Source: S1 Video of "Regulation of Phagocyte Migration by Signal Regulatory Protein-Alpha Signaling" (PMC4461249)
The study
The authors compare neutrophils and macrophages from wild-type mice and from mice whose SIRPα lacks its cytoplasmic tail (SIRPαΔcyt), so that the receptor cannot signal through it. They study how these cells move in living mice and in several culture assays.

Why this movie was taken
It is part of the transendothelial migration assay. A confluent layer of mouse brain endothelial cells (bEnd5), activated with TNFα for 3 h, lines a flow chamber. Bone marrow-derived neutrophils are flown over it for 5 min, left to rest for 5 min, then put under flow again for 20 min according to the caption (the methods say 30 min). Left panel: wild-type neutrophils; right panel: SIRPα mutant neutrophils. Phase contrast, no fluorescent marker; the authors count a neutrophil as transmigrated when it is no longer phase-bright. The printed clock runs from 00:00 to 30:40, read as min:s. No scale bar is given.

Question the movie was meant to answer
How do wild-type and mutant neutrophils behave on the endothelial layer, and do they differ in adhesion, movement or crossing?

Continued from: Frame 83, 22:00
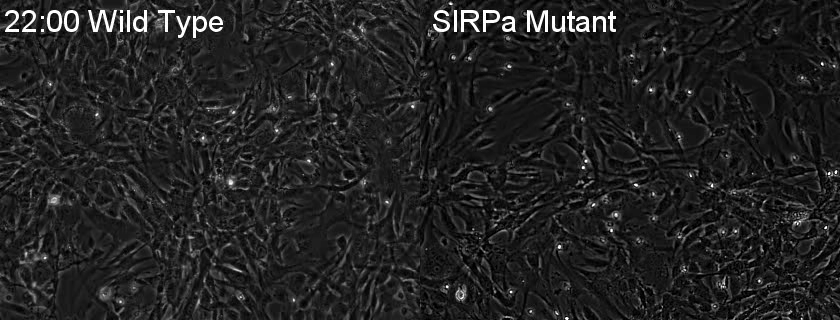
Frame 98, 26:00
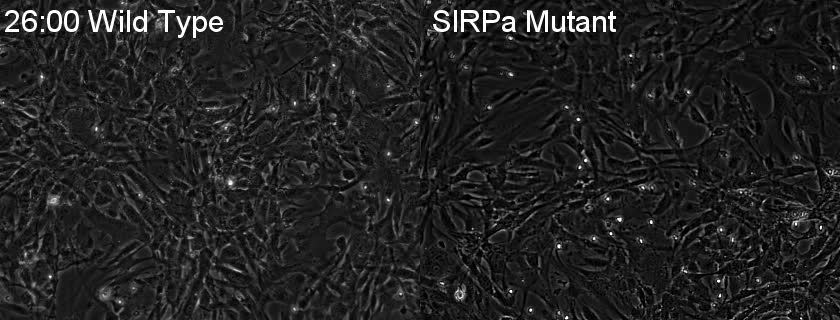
Several wild-type neutrophils crawl long distances and some lose phase brightness, but the layer as a whole is not fading: bright wild-type cells recover from about 13 to 17 while mutant ones dip slightly. Near the granular patch, one creeps steadily for two to three diameters until 24:00 and is gone by 24:40. Two others travel three to six diameters: one dims from about 24:00 and is a faint smear by 26:00, while the other stays compact until 24:00, then elongates and fades. Gradual dimming in attached cells suggests spreading on, under or between bEnd5 cells. One held cell fades beneath a spindle at about 25:20. The abrupt losses, including one between 22:20 and 23:20, could equally be release.

These paths again run mostly the same way, so drag or a shared endothelial cue may bias them. Still, one neighbour barely moves, so attachment or motility differs between cells. Mutant cells shift about a third as far.

Many mutant neutrophils around the central bundle remain bright and attached. A large ringed one becomes compact and bright again, showing reversible shape change. The mutant cell that turned dark at 20:40 stays dark and keeps creeping through 26:00, and a second dark body lies near the bundle, so lasting darkening is seen at least as well in the mutant. More wild-type crossing cannot be inferred here.

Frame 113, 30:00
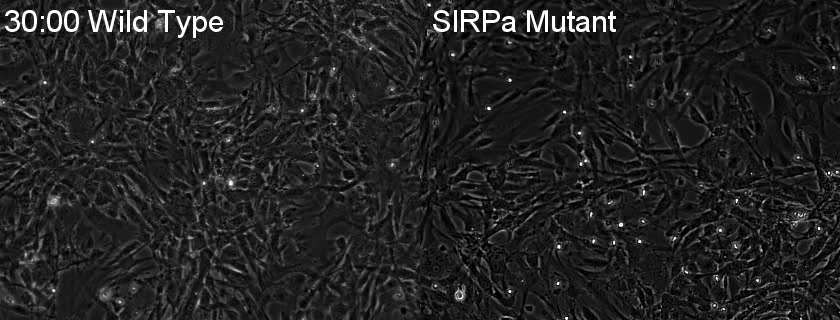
Attached neutrophils of both genotypes are still crawling, and those left on the mutant side mostly keep their grip. Around the central bundle nearly every bright mutant neutrophil persists. One ringed cell compacts by 27:20 and creeps on, another advances about three diameters, and one edges sideways, while the tight pair beside them stays fixed. Several are elongated by 30:00. Unequal paths and lengthening fit polarised crawling on β2 integrins without the SIRPα tail, although most steps share one direction, so flow may bias them.

One member of a mutant pair brightens briefly, then fades beside a partner that stays bright. Nearby, a dark rounded body becomes sharper and larger by 29:20. It has been there for several minutes and lies close to where a mutant cell turned dark at about 11:00 and then narrowed, so it is probably that neutrophil beneath or flattened on the layer, although an endothelial gap is possible. The mutant cell dark since 20:40 is still dark and still moving after more than nine minutes, which favours a true crossing.

Wild-type neutrophils also creep, on average more than twice as far as mutant ones: one approaches the fixed bright body from about 26:40. Another dims gradually after 27:40 and is lost by 30:00, by crossing or release. Bright counts hold near 17 wild-type and 40 mutant, so neither layer is losing cells quickly now.

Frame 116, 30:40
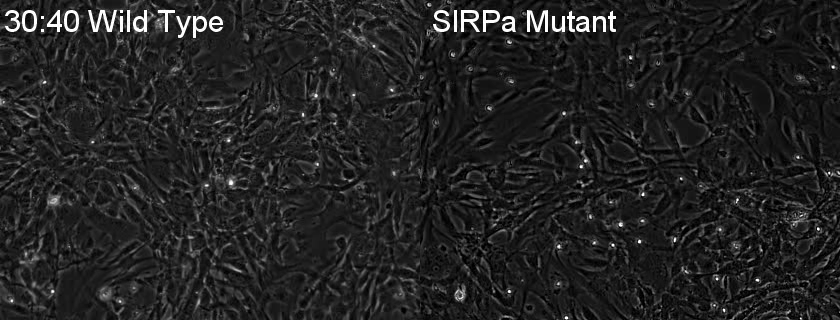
Attached neutrophils keep changing shape at the end of the run, and much of their dimming proves reversible. On the upper downstream wild-type endothelium, a dim ringed cell and a granular one become compact and bright in place by 30:40, while a third dims at 30:20 and recovers. Cortical actin remodelling probably drives such rounding and spreading, although focus could add to it. Another wild-type cell lengthens as it creeps, and the one approaching the fixed bright body edges closer.

The most striking reversal is on the mutant layer: the dark rounded body near the central bundle shows a bright spot at 30:20 and is a compact bright cell at 30:40. A neutrophil long dark has therefore rounded up or come back out, and was not an empty gap, unless a new cell landed exactly there. The other long-dark mutant cell stays dark, so it remains the best example of completed crossing. Phase darkness must last and the cell must move on before it counts.

Most mutant neutrophils hold position. Several on the upper endothelium and near the central bundle turn ringed together, which suggests a small focus change more than simultaneous crossing.

Both genotypes arrest, crawl, darken and persist, so SIRPα-tail signalling is not required for these steps. More bright mutant cells remain, but unequal delivery and release leave any difference in crossing unresolved here.

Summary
TNFα-activated brain endothelium captures flowing neutrophils. In other work, selectins form brief tethers, β2 integrins then arrest the cells, and these polarise, crawl and cross. Both layers already carry some bright cells at 00:00. Fast, cell-laden flow begins at 02:40 to 03:00 and sweeps off about half of them on each layer. Until about 06:40 roughly a third of cells exchange every 20 s around a firmly held core, and numbers peak near 46 wild-type and 58 mutant at about 06:00 to 06:40. From 07:00 most cells hold as delivery thins. Wild-type bright cells then fall to about 20 by 12:00, mostly by vanishing abruptly, and stay near 17; mutant cells settle near 40 to 45 and stay. Passing cells become rare after about 12:40, with a few at 16:20 and 17:40 to 18:00, so the rest period is not sharply visible. Some neutrophils of both genotypes turn from bright to dark in place from 07:00. One mutant cell stays dark and creeps from 20:40 to the end, as expected of crossing, but others brighten again after minutes.

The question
Partly answered. Both genotypes adhere, resist shear, crawl and darken, so none of these steps strictly needs the SIRPα tail. In these two fields they do differ in movement: from 07:20 to 18:20 tracked wild-type cells were displaced about three and a half times as fast as mutant cells, mostly one way along the flow axis, and about twice as fast afterwards. They also differ in retention, since wild-type lost over half of its bright cells between 06:40 and 12:20 and the mutant about a fifth. More remaining phase-bright mutant cells would count as less crossing by the authors' criterion, but most wild-type losses left no dark cell and look like release. A difference in crossing is not established: delivery and shear may be unequal, contrast differs, darkness can reverse, and there is one field per genotype. A crossed fraction, tracked per cell over replicates, is needed.

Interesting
First, dark neutrophils can return to bright. A mutant cell dark from about 07:00 is bright by 16:00, another dark body brightens at 30:40, and a wild-type cell beside an endothelial ridge alternates. They may spread into gaps, probe the endothelium, or come back from beneath; reverse migration is known in mouse venules (PMC4504024). I am sure of the reversals, less of the cause. Confocal imaging of labelled neutrophils with VE-cadherin or PECAM-1 would separate these.

Second, mutant cells stay put while wild-type cells travel and are lost. The tail normally restrains Mac-1-dependent adhesion in other leukocytes (PMC7581795), so stronger integrin anchoring without it is a reasonable guess; weaker shear or a stickier layer in that chamber is the alternative. Perfusing both genotypes together in different dyes, then blocking LFA-1 or Mac-1, would test it.

Third, wild-type crawling is strongly one-way, and a few mutant cells move the same way. This could be drag or shear-guided crawling; I am confident of the direction only. Reversing the flow would separate them.

